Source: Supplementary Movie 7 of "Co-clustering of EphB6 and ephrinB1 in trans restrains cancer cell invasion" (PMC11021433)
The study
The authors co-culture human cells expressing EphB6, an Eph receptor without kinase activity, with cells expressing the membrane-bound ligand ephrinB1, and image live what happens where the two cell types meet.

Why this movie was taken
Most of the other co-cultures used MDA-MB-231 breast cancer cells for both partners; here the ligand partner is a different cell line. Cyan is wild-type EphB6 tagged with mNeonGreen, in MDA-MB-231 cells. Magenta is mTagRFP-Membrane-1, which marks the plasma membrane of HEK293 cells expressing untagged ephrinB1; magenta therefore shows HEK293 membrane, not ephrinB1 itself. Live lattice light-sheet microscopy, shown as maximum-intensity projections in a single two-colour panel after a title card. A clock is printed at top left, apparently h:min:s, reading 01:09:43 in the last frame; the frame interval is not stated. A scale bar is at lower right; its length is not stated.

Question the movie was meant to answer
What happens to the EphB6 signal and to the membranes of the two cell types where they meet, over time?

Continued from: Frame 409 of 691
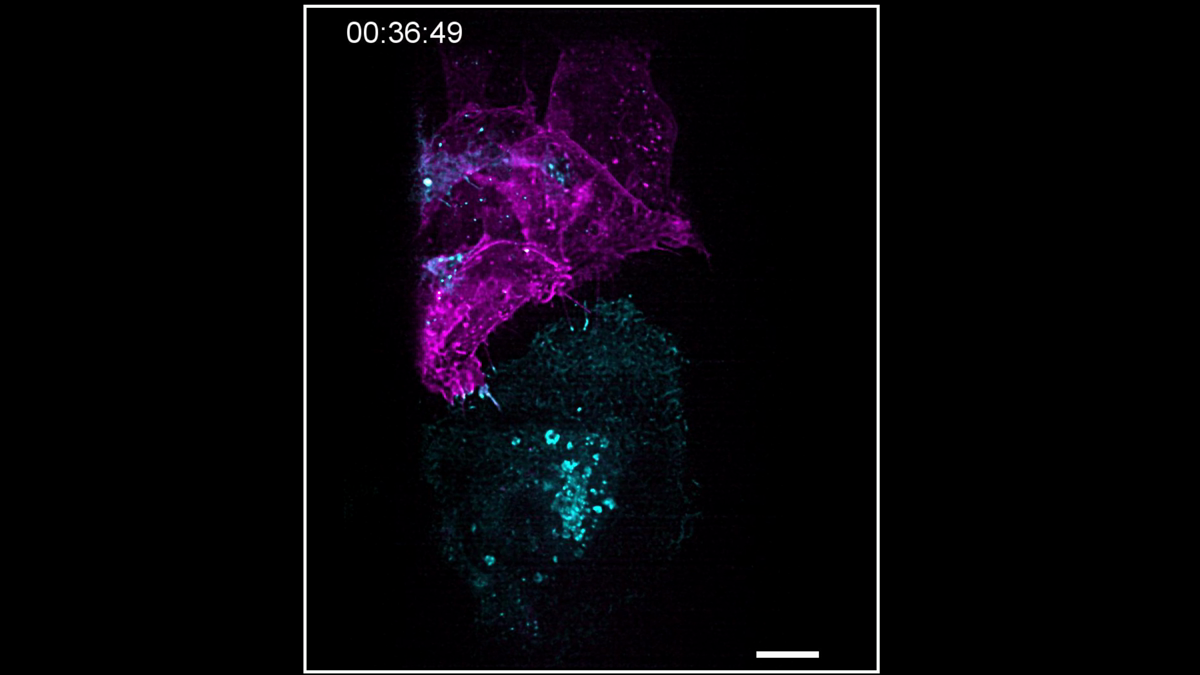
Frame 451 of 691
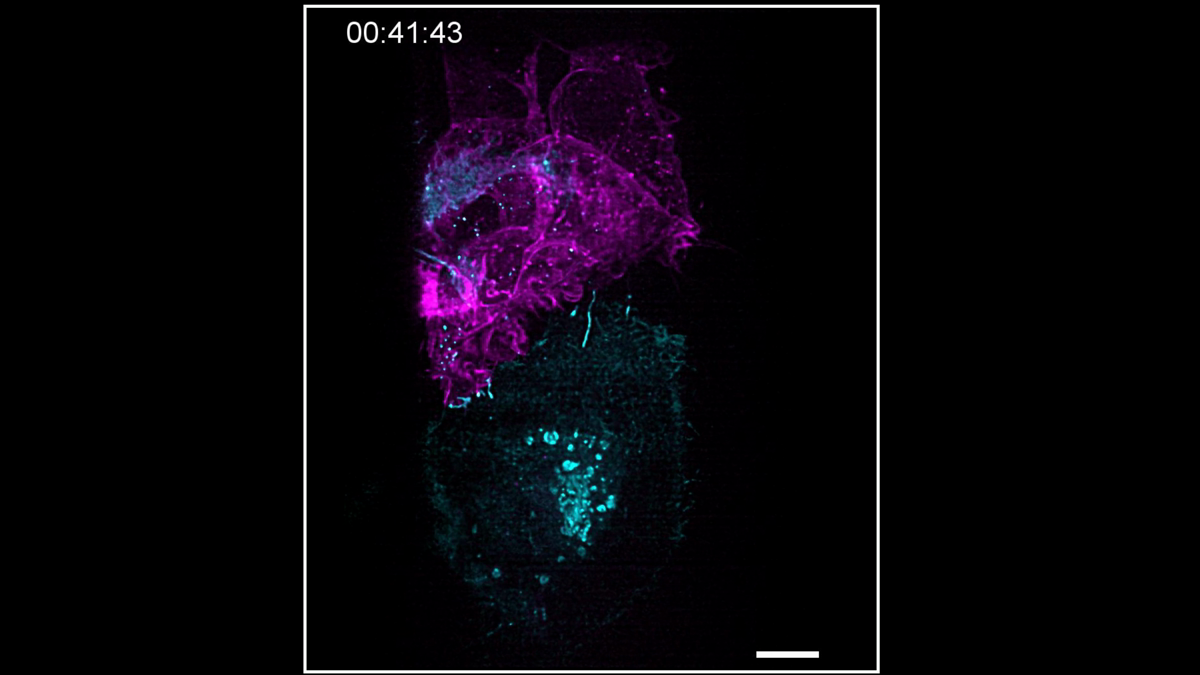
EphB6 tubules now elongate at both contacts, and at the re-engaged site they grow mainly inward. There, two short rods become a long parallel pair by about 40:00, still facing fine HEK293 threads. By 41:43 one has shrunk to a spot near the margin while the other is longer still, its inner end having advanced by about a quarter of a scale bar since 37:18. This qualifies my traction explanation: HEK293 withdrawal alone would not carry the inner end that way. The MDA-MB-231 cell probably pulls it inward by endocytosis, actin flow or motors, or a HEK293 filopodium pushes in.

At the other contact, a mixed spike becomes two by 38:30, with HEK293 membrane reaching beyond the EphB6 at their ends, supporting HEK293 membrane inside or alongside tubules. The HEK293 lobe then withdraws into long fibres at 40:02, and the rods collapse to short pieces by 41:43 as it folds into ruffles. EphB6 spots over that lobe could be receptor it has taken up, or overlap.

The spot left by the collapsed rod completes its slow drift and lies among the leading vesicles by about 39:10, consistent with delivery, though fusion is not seen.

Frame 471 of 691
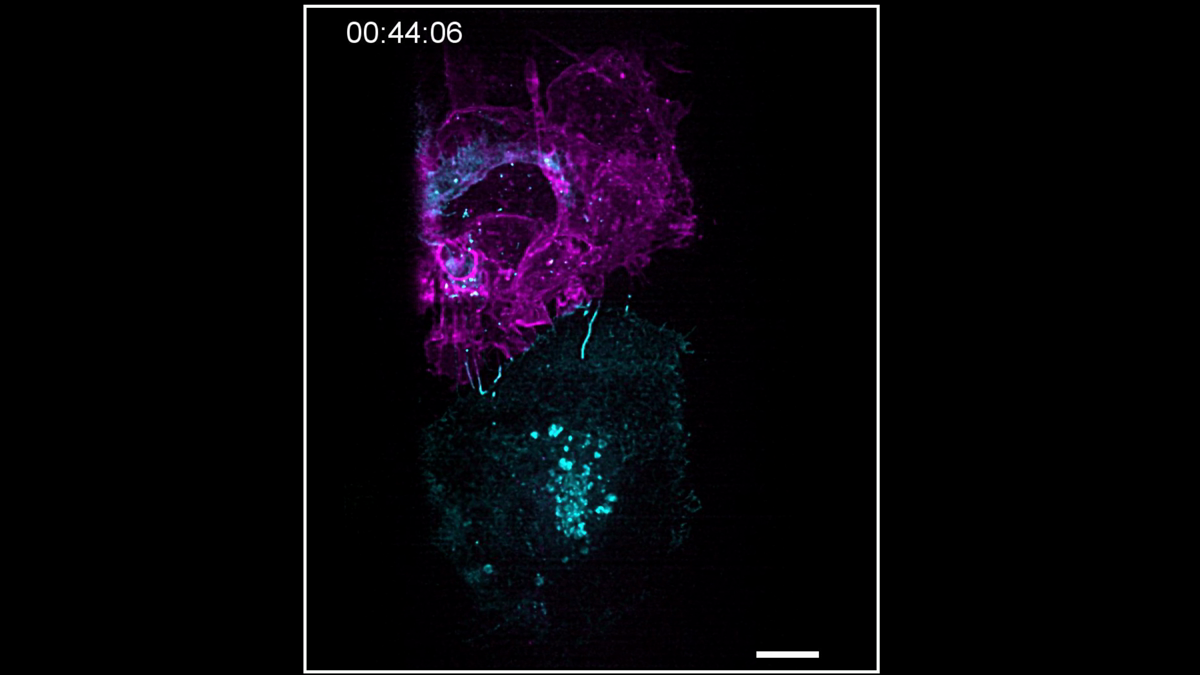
The HEK293 lobe beside the persistent contact stays folded until about 43:50, then pulls back by 44:06 into parallel fibres still reaching the MDA-MB-231 edge. EphB6 rods there, already lengthening from about 42:50, become thin lines along those fibres, pointing outward. This fits traction on uncut receptor–ligand complexes drawing out tethers, whether from MDA-MB-231 membrane or as HEK293 fibres coated with EphB6.

At the re-engaged site, the long rod instead persists and its inner end creeps slightly farther inward, even as HEK293 membrane comes closer to its outer end. Retraction does not explain that growth, so tubules probably arise by both outward pulling and inward transport or insertion.

Among the HEK293 cells, the gap widens and EphB6 at its border is drawn into an arc, consistent with tension across an adherent contact. Nearby, a HEK293 membrane ring closes around EphB6-positive material as the adjoining EphB6 strand disappears. It could be an engulfment cup, but a ruffle lying over the other cell's process would look similar.

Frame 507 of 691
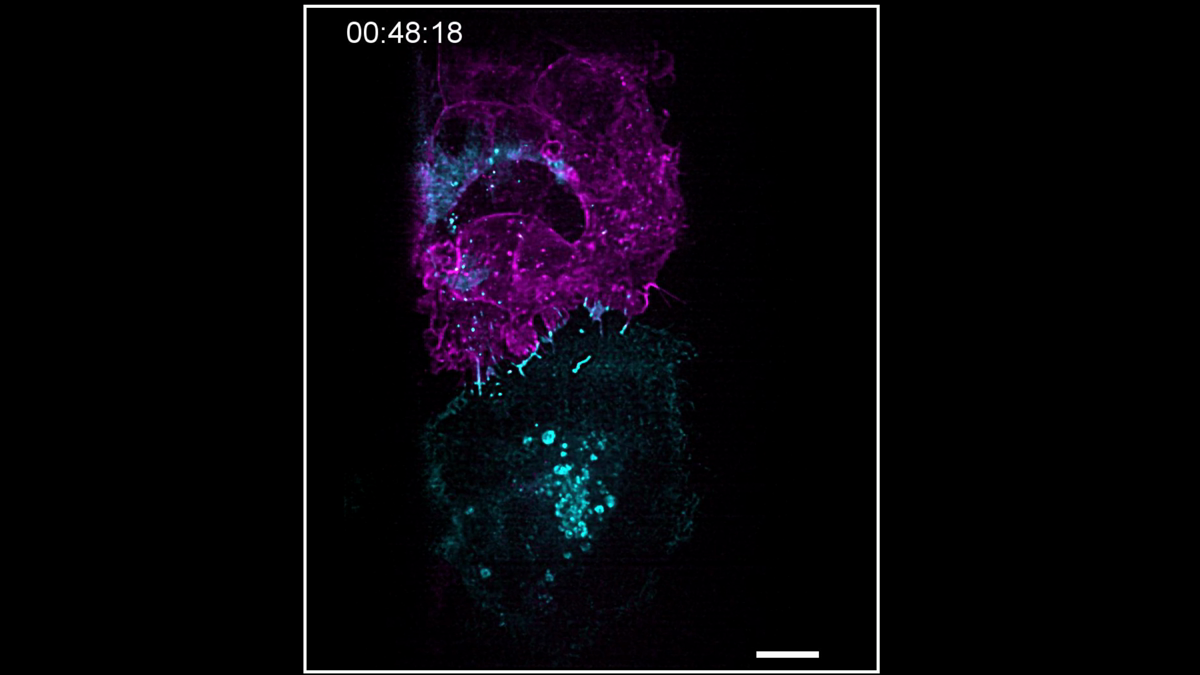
The long EphB6 rod separates from the MDA-MB-231 margin, the clearest sign so far that a tubule can be released into the cell. At 46:38 it still reaches the edge, where it forks into two strands that meet HEK293 membrane. By about 46:51 a gap has opened at the fork: the inner part lies free, while the outer strands stay with the HEK293 side, one drawing out as a spike richer in HEK293 membrane. The free piece kinks and shortens by 48:18. Membrane scission followed by inward retention fits best, because both cut ends are visible and loss of signal would not make the freed piece swing round. A spot between it and the edge was already there before the cut, so it is not a remnant.

Meanwhile the HEK293 cells spread along the space between the two contacts. From about 45:30 a web-like sheet carrying both labels covers the margin, then by 47:36–48:18 draws out into tapered spikes tipped with short EphB6 rods. Rods thus appear along a broader front as sheets retract, supporting adhesion plus traction.

Among the HEK293 cells, the membrane ring separates from the EphB6-positive patch, which persists beside it, weakening my engulfment-cup suggestion.

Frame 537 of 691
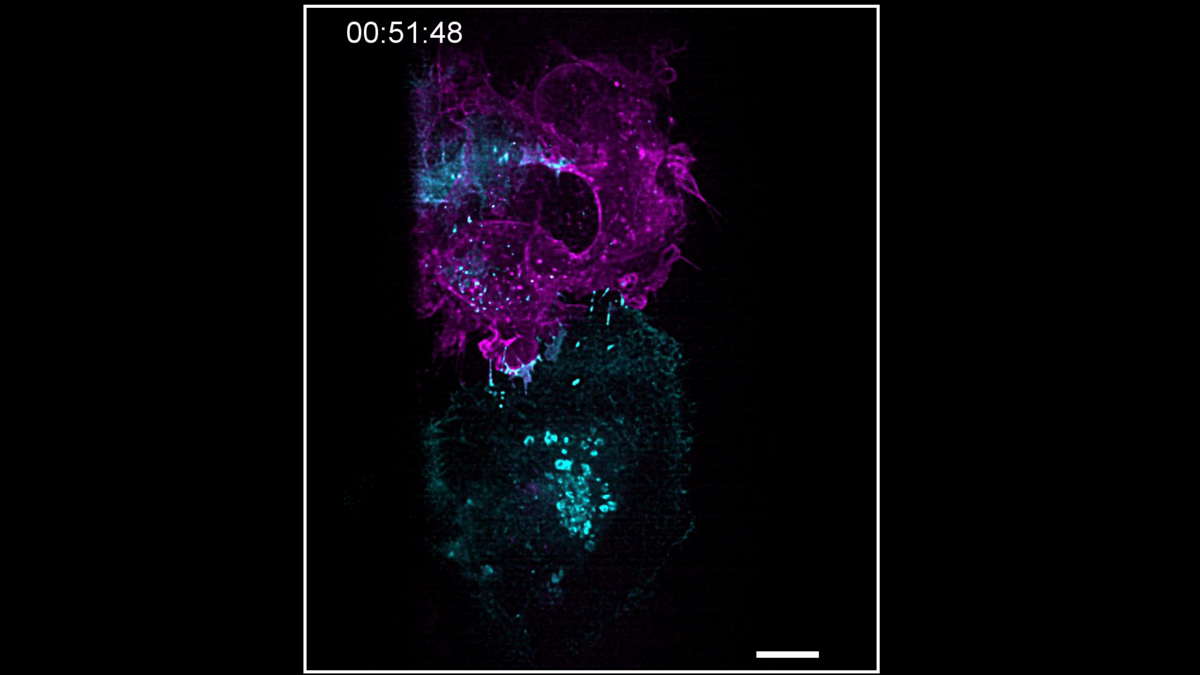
The piece of EphB6 rod released into the MDA-MB-231 cell compacts and moves inward, supporting scission followed by endocytic transport. It is still elongated at 49:00, shortens by 49:58, and by 51:48 is a compact oval about 0.3 scale bar closer to the clustered vesicles. A membrane tube freed from tension would probably round up this way, but a surface cluster carried by actin flow could look similar. The neighbouring rod repeats the event: it breaks at about 49:11, and by 49:39 its inner piece lies free inside the margin, then drifts inward while shortening. Release is therefore not a single accident.

At the margin behind them, the HEK293 sheet carrying both labels thins as it withdraws, resolving by 50:40 into parallel EphB6 rods that persist across a widening gap. Adhesion therefore probably survives at discrete clusters, each drawn into its own tether.

Farther along, another HEK293 lobe pushes over the MDA-MB-231 edge from 49:25, with EphB6 collecting into a crescent along its front, so new engagement and withdrawal proceed side by side. A long mixed spike next to it shortens; the EphB6 spots at its base were already present before it did, so they need not be its fragments.

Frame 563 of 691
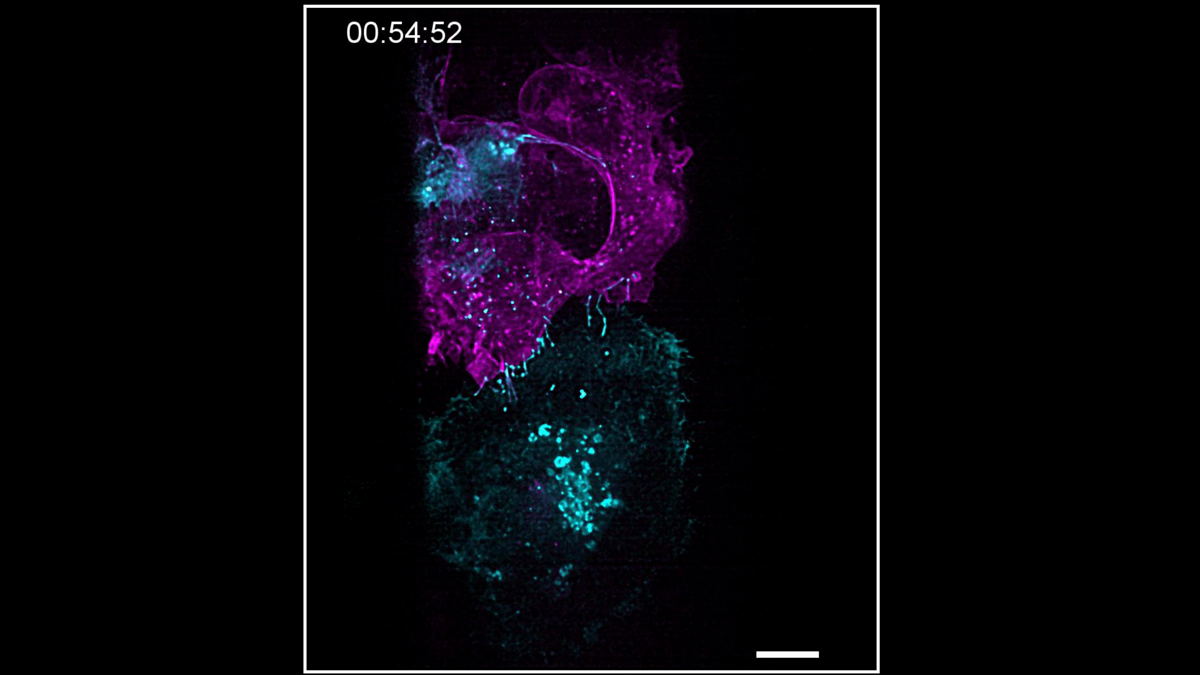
The broad HEK293 lobe's contact breaks up into separate adhesions. EphB6 along its front joins into a nearly continuous line by 53:12, then from 53:37 to 54:52 resolves into a row of short rods as the lobe flattens. This again suggests that a zippered contact loosens between receptor–ligand clusters, each held as its own tether.

At the neighbouring site, two short rods lengthen by about 53:12 and persist, one clearly wavy. They reach from the HEK293 edge into the MDA-MB-231 area. A wavy tubule is probably not under steady tension, so inward growth or insertion of membrane may add to pulling here.

The compacted rod piece creeps slightly toward the vesicles and becomes irregular, perhaps an endosome changing shape; it has not visibly fused.

Among the HEK293 cells, bright EphB6 pulls back from the widening gap after 53:37, leaving thin strands carrying both labels along the HEK293 border. Tether formation therefore probably also occurs at this second contact, although strands overlapping in projection remain possible.

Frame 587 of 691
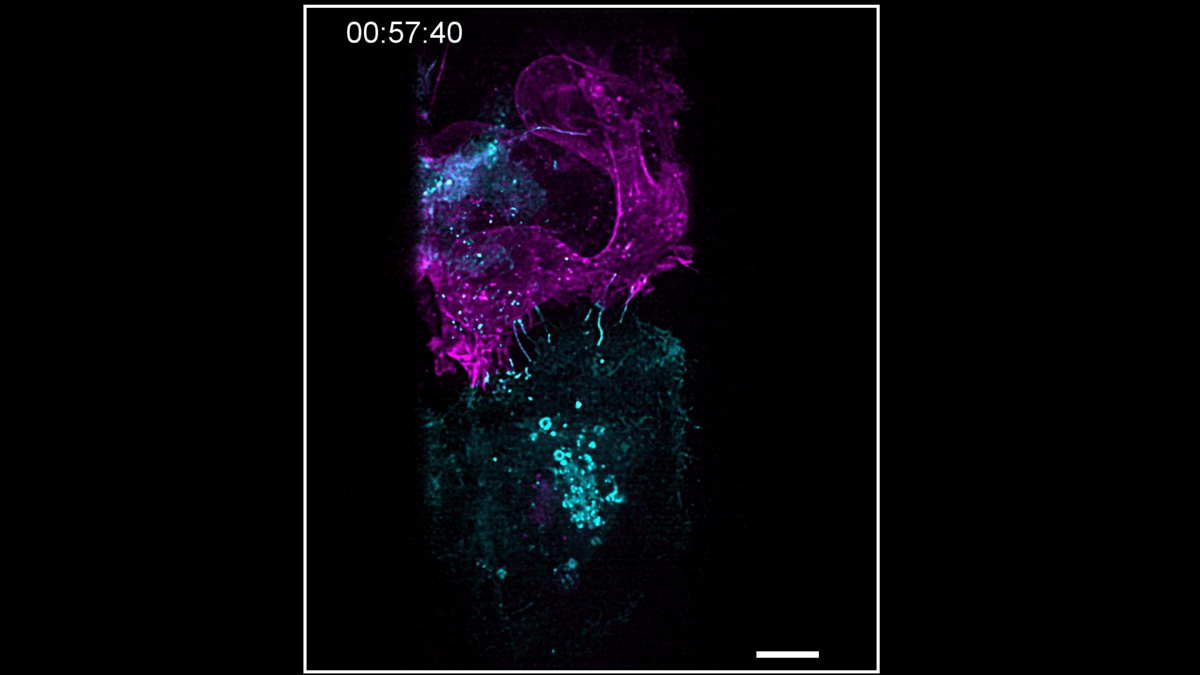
The withdrawing HEK293 lobe turns the row of short EphB6 rods into long tethers, the clearest case yet of pulling lengthening several at once. As the lobe folds into ruffles, the rods extend into roughly parallel threads by 55:43–56:16, with bright EphB6 at their MDA-MB-231 ends. Those ends are probably receptor–ligand adhesions. By 57:40 several threads are thinner and fewer, and short EphB6 pieces lie near the margin. Thinning under tension followed by breakage fits, although individual breaks are not resolved.

Beside them, the wavy rod persists and still joins a HEK293 thread, while its partner shortens; tubules in the same contact therefore have separate fates. A further EphB6 thread forms where the adjacent HEK293 sheet retracts.

The compacted rod piece rounds up and moves a little closer to the vesicles, still without visible fusion.

Among the HEK293 cells, the EphB6-positive strand lifts off the curved border and straightens, consistent with release of one attachment under tension. The other EphB6 cell meanwhile spreads a faint sheet into the gap, so its earlier pull-back was not lasting retreat.

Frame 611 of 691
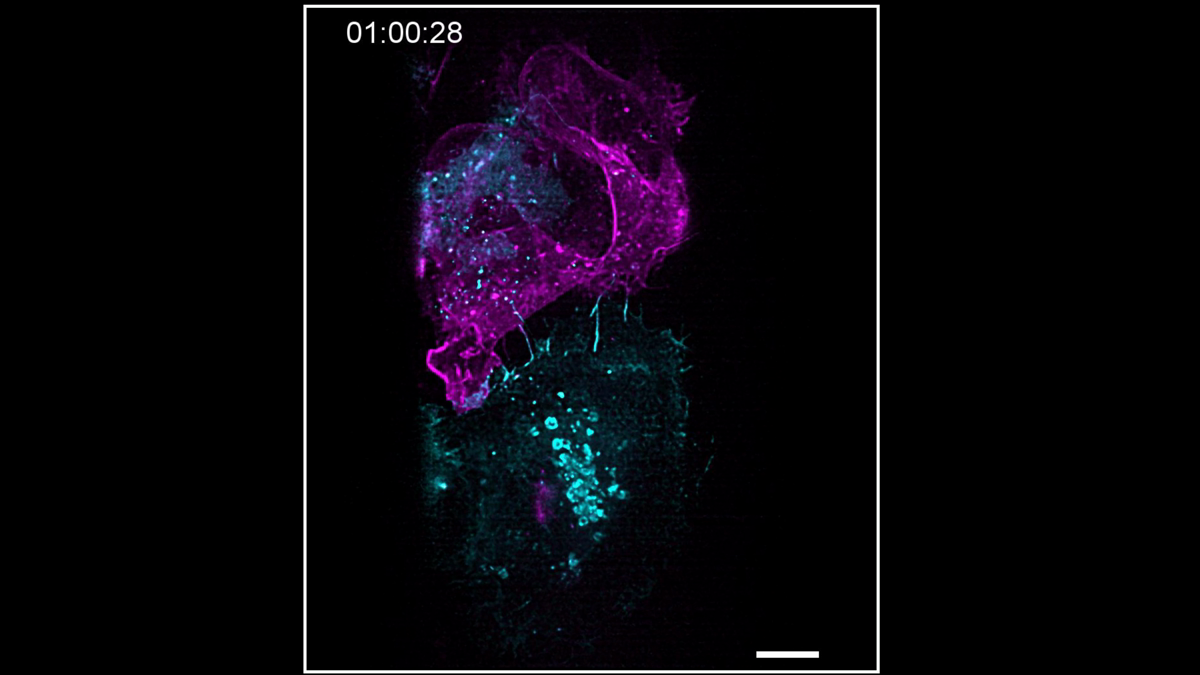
Renewed pull from the HEK293 side straightens the wavy EphB6 rod, so its earlier slack was temporary. Small HEK293 protrusions reach its outer end at 58:06 and withdraw into fine threads by 59:04. Over the same period the rod becomes straighter and somewhat longer, and it stays so as the gap widens. Uncut receptor–ligand complexes probably transmit this tension. The inner end does not slide outward, so it is probably anchored, perhaps to the MDA-MB-231 cortex.

The neighbouring group of tethers dwindles to one main thread, still attached to an EphB6-bright point; the rest probably broke or merged. The HEK293 lobe nearby first crumples, with EphB6 pieces forming a beaded chain beside it. By 1:00:28 it opens again, with an EphB6 network where it overlies the edge, consistent with re-engagement.

The compacted rod piece drifts sideways without visible fusion. Among the HEK293 cells, the EphB6-positive strand fades while the other EphB6 cell keeps spreading into the gap.

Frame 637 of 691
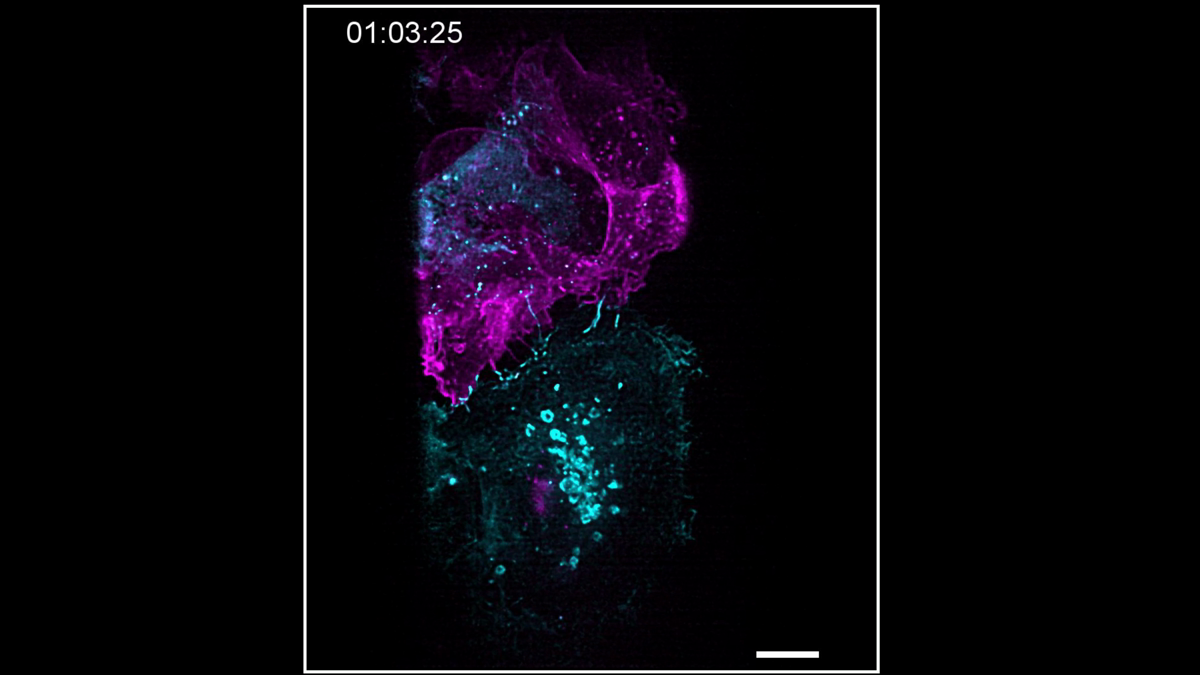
The straightened EphB6 rod is cut and releases its inner part into the MDA-MB-231 cell, so the inner-end anchor I proposed was not lasting. A break appears along the rod at about 1:00:51, and by 1:01:05 the inner piece lies free and curled while the outer part, now forked, still joins HEK293 membrane. The piece stays near the margin until about 1:02:15, is stretched out about half a scale bar deeper at 1:02:34, and is nearly a spot by 1:03:11. This repeats the earlier releases and strengthens scission followed by inward transport; elongation during the fast move suggests motors pulling on it. The neighbouring rod also shortens, and both outer rods still face HEK293 threads, so releasing a piece does not end the attachment.

Meanwhile the HEK293 lobe folds, gathering EphB6 into a bright line at its front by 1:01:36–1:02:01, then advances along the front with fine spikes and narrows the gap. EphB6 there becomes a beaded chain of spots and short rods, suggesting that renewed contact relaxes tethers and concentrates receptor in clusters.

The other EphB6 cell's spread into the HEK293 gap has stalled.

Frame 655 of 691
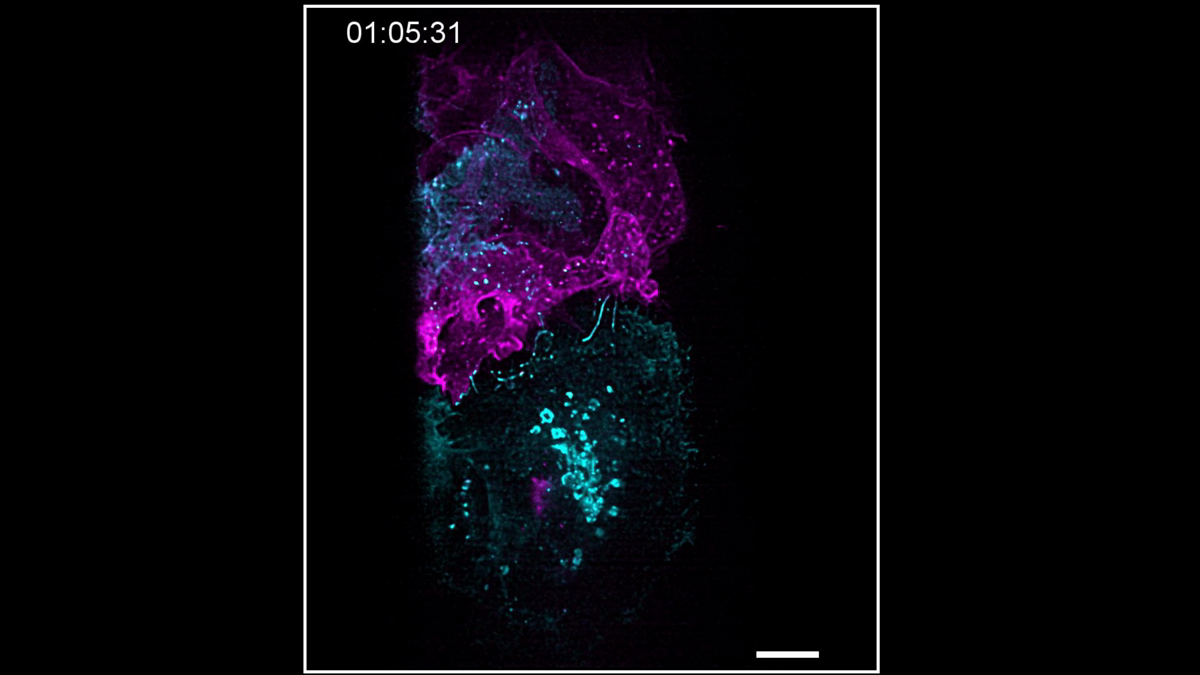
The two contacts diverge again: the persistent HEK293 lobe lets go of much of its front, while the rods at the re-engaged site lengthen. From about 1:04:24 the lobe loses its spikes and folds into thick, looped ruffles, and by 1:05:31 a gap separates them from much of the MDA-MB-231 margin. EphB6 stays there as broken dashes, spots and one curved piece, so clusters again outlast visible partner attachment; curling suggests low tension. Whether they keep ephrinB1 or HEK293 membrane cannot be read here.

At the re-engaged site, the main rod grows modestly, with its inner end creeping inward while its outer end still faces HEK293 membrane. Its neighbour extends as a thinner thread. The HEK293 process above compacts and folds its sideways spikes, so pulling may contribute, but inward transport or insertion better explains the inner end's advance.

The recently released piece, now a compact spot, drifts about a quarter of a scale bar farther to the edge of the clustered vesicles without visible fusion. A row of EphB6 spots also appears away from the contact; its origin is unclear.

